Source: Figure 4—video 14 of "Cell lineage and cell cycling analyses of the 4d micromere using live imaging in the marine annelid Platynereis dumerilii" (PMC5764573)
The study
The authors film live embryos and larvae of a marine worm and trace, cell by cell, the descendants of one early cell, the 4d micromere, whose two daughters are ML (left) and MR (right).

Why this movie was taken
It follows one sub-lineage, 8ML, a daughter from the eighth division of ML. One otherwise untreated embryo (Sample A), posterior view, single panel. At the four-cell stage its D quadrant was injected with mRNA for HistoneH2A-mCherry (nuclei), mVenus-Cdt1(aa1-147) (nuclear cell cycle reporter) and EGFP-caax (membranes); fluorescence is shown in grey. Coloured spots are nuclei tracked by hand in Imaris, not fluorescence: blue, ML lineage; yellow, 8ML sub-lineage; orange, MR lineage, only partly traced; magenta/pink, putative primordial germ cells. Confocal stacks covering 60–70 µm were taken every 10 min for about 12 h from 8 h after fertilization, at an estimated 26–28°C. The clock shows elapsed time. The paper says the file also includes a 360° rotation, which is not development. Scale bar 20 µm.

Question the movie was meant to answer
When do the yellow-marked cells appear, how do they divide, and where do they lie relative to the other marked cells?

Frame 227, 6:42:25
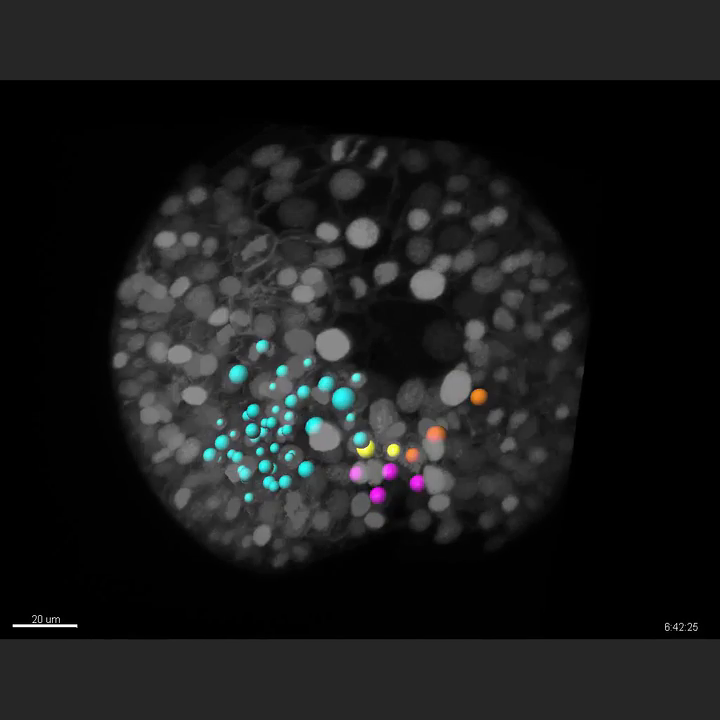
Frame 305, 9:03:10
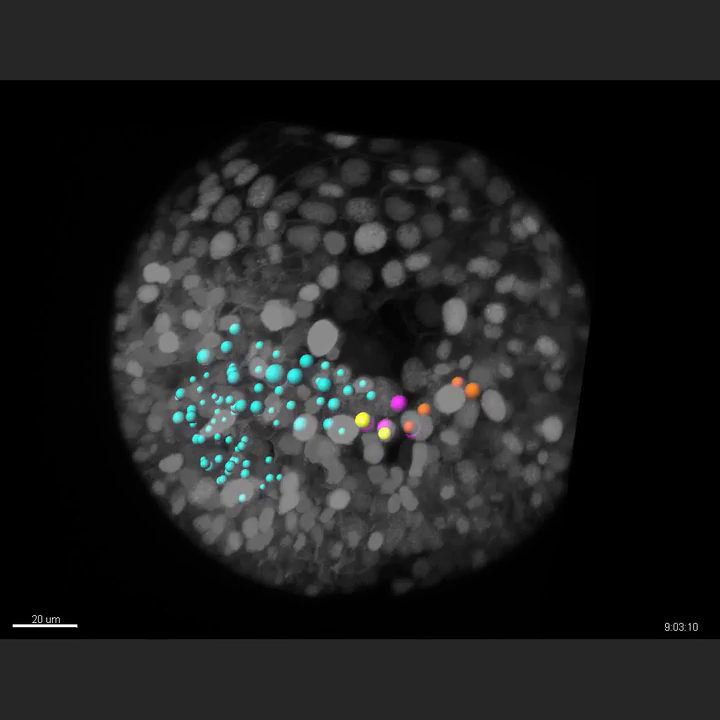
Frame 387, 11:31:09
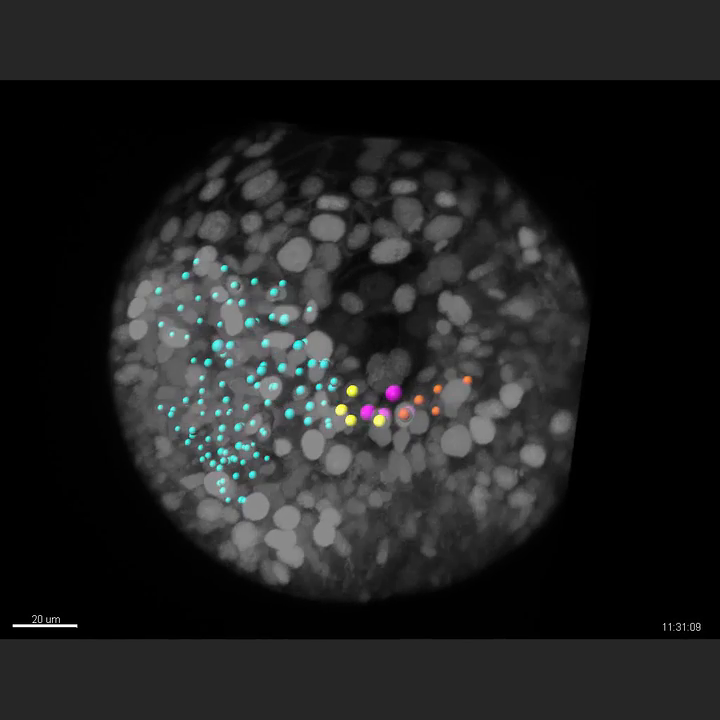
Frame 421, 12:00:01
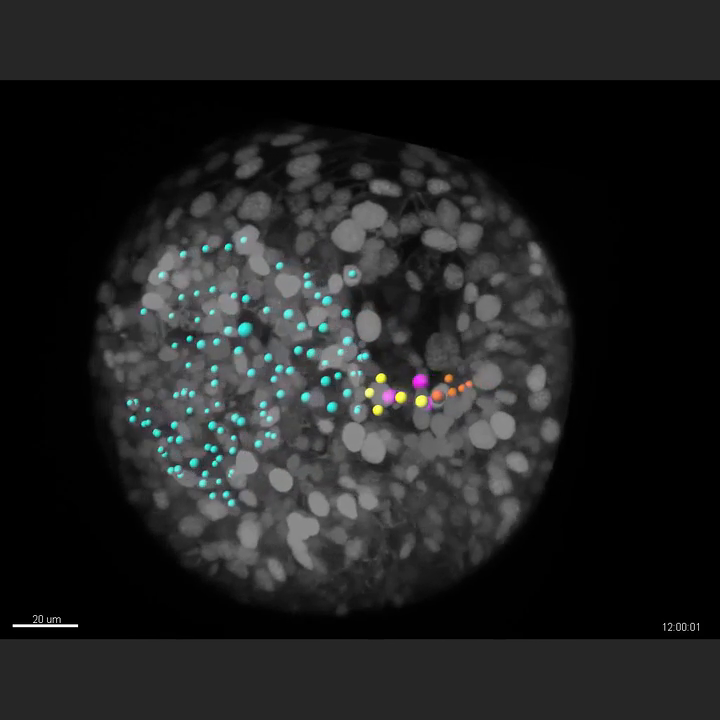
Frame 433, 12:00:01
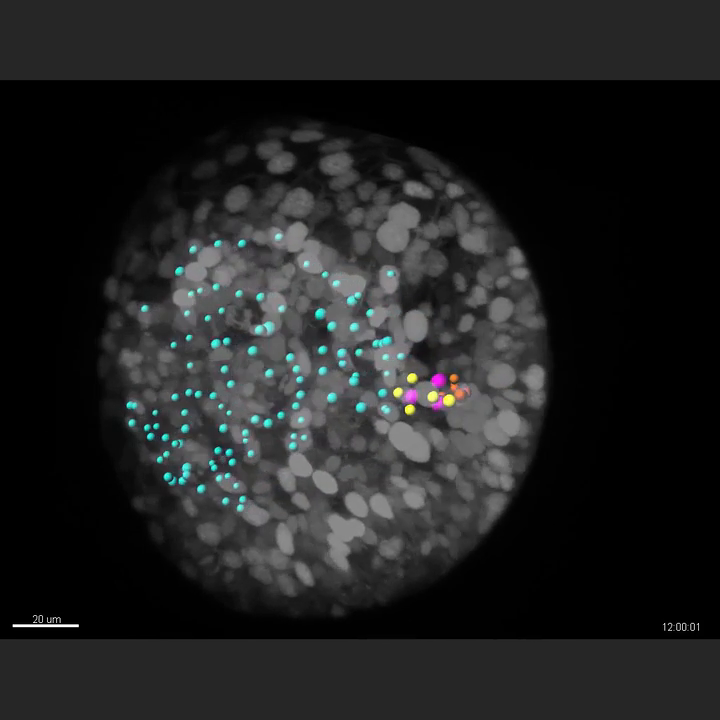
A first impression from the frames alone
The innermost MR cells divide on nearly the same schedule as 8ML, so they may be its right-side twin (8MR). Seen: one innermost MR marker sits mirror-image to 8ML through 6:42. It becomes two close, small markers by 7:00, just after 8ML divides (6:38-6:42). An apparent third appears just lateral by about 9:46, close to 8ML's third cell at 9:21, while the most medial MR marker still looks single. Further MR markers appear by 11:31 and 12:00, when 8ML goes from three to five. Inference: the tracked inner MR cells could be 8MR progeny with the same slow, staggered pedigree, the midline branch again being the slow one. My notes dismissed MR because it is only partly traced, but the inner markers look continuous. Bilateral agreement within one embryo would argue against chance delay. Weakness: overlap and selective tracking can change marker counts.

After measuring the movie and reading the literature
Left and right growth-zone founders divide nearly together
In this one worm embryo, the tracked cells just right of the midline are the right-hand counterparts of the yellow left-hand cells, and three of their four divisions came within about 20 minutes of the matching left-hand ones, as the source paper already reports.

What could not be tested comes first. The markers are hand-placed, and I could not confirm right-side mitoses in the fluorescence or repeat the timing in another movie: the Sample B, Sample C and raw Sample A movies have no lineage spots and are too crowded, and the lateral view uses the same tracks with the right side mostly hidden. The movie evidence is therefore one embryo.

At the eighth division, each of the worm's two mesoblasts leaves a small cell, 8ML on the left and 8MR on the right, beside the germ cells. The movie highlights 8ML in yellow. The first reader noticed that the innermost orange cells on the right keep the same timetable and guessed that they are 8MR.

The pixels support this. Yellow goes from one to two at frame 227 (6:42) and inner orange at frame 233, one stack later. Yellow reaches three at frame 315, inner orange at frame 327, two stacks later. Both start a third round at frame 387. So three of three resolved right-side divisions fall within two stacks of the left. The fourth is not resolved: the sixth orange marker appears well to the side, near an older MR marker. On both sides the midline daughter stays single for about five hours.

Lateral orange markers come and go without divisions, so MR totals mean little. The inner marker is continuous only from about frame 135. Meanwhile blue markers rise about tenfold, so this is not a pace shared by all ML cells.

The source paper settles the identity and reports the finding. Figure 5 figure supplement 1 labels these spots 8MR and draws left and right trees for three embryos. Its Sample A offsets match mine. The text says three cells per side become five at around the same time, not perfectly simultaneously. Figure 7 and its first supplement cover only the left side; the second includes 8MR for Samples B and C.

One published result limits the reading. In Sample B's tree the right divides clearly ahead of the left, perhaps by five or six stacks in the later rounds on my estimate, and the left shows only four end branches. Branching order is more alike than exact timing.

What is left is small: one silent branch in six of six drawn half-lineages, lying at the midline on both sides of Sample A. Its position elsewhere, its cause, and whether it is arrest or a long cycle are untested. The observation and identity are sound, and already published for this same embryo.

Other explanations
1. Extra orange markers were added to tracking rather than born. True for some lateral MR markers. For the inner ones, 3 of 3 resolved splits replace one marker by two neighbours and match the published tree. Not excluded for the unresolved fourth. For the three, about 3%.
2. The inner markers belong to 8mr or another MR branch. Against: the direct 8MR label in Sample A. About 2%.
3. Whole-embryo synchrony rather than a shared 8ML/8MR schedule. Blue ML markers rise from about 9 to about 93 (automatic, undercounting in crowds) while yellow goes from 1 to 5 between f109 and f399; Fig 7D shows 8ml cycling faster than 8ML. Other MR branches are too partly traced to compare. About 5%.
4. Chance. Three splits in one embryo is a small count and no formal test was possible; similar trees in three embryos make it unlikely, though Sample B is loose in timing. About 5%.

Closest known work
Nearest: PMC5764573 (opened, the source). Same embryo, cells and claim, with trees from three embryos; all that is left over is the midline position of the silent branch in Sample A. PMC3724503 (opened, passages): in the snail Crepidula, left and right 4d daughters form generally in synchrony with slight asynchrony; different species, first five daughter pairs. PMC3348064 (opened, passages): in Platynereis the first small cells of left and right mesoblasts arise simultaneously, and growth-zone cells take up EdU only from 14 h; no 8ML/8MR pedigree.

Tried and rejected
Could not be run: confirming mitoses in fluorescence for the right-side cells, and repeating the timing in Samples B and C (no spots, too crowded); the original Imaris tracks are not available here. Rejected: total orange blobs as cell number. Unresolved: the last MR split, from the rotation and Fig 5A'-A'''. My time-point labels differ by up to one step depending on how a nearly unchanged stretch is counted, so frames and clock times are given.

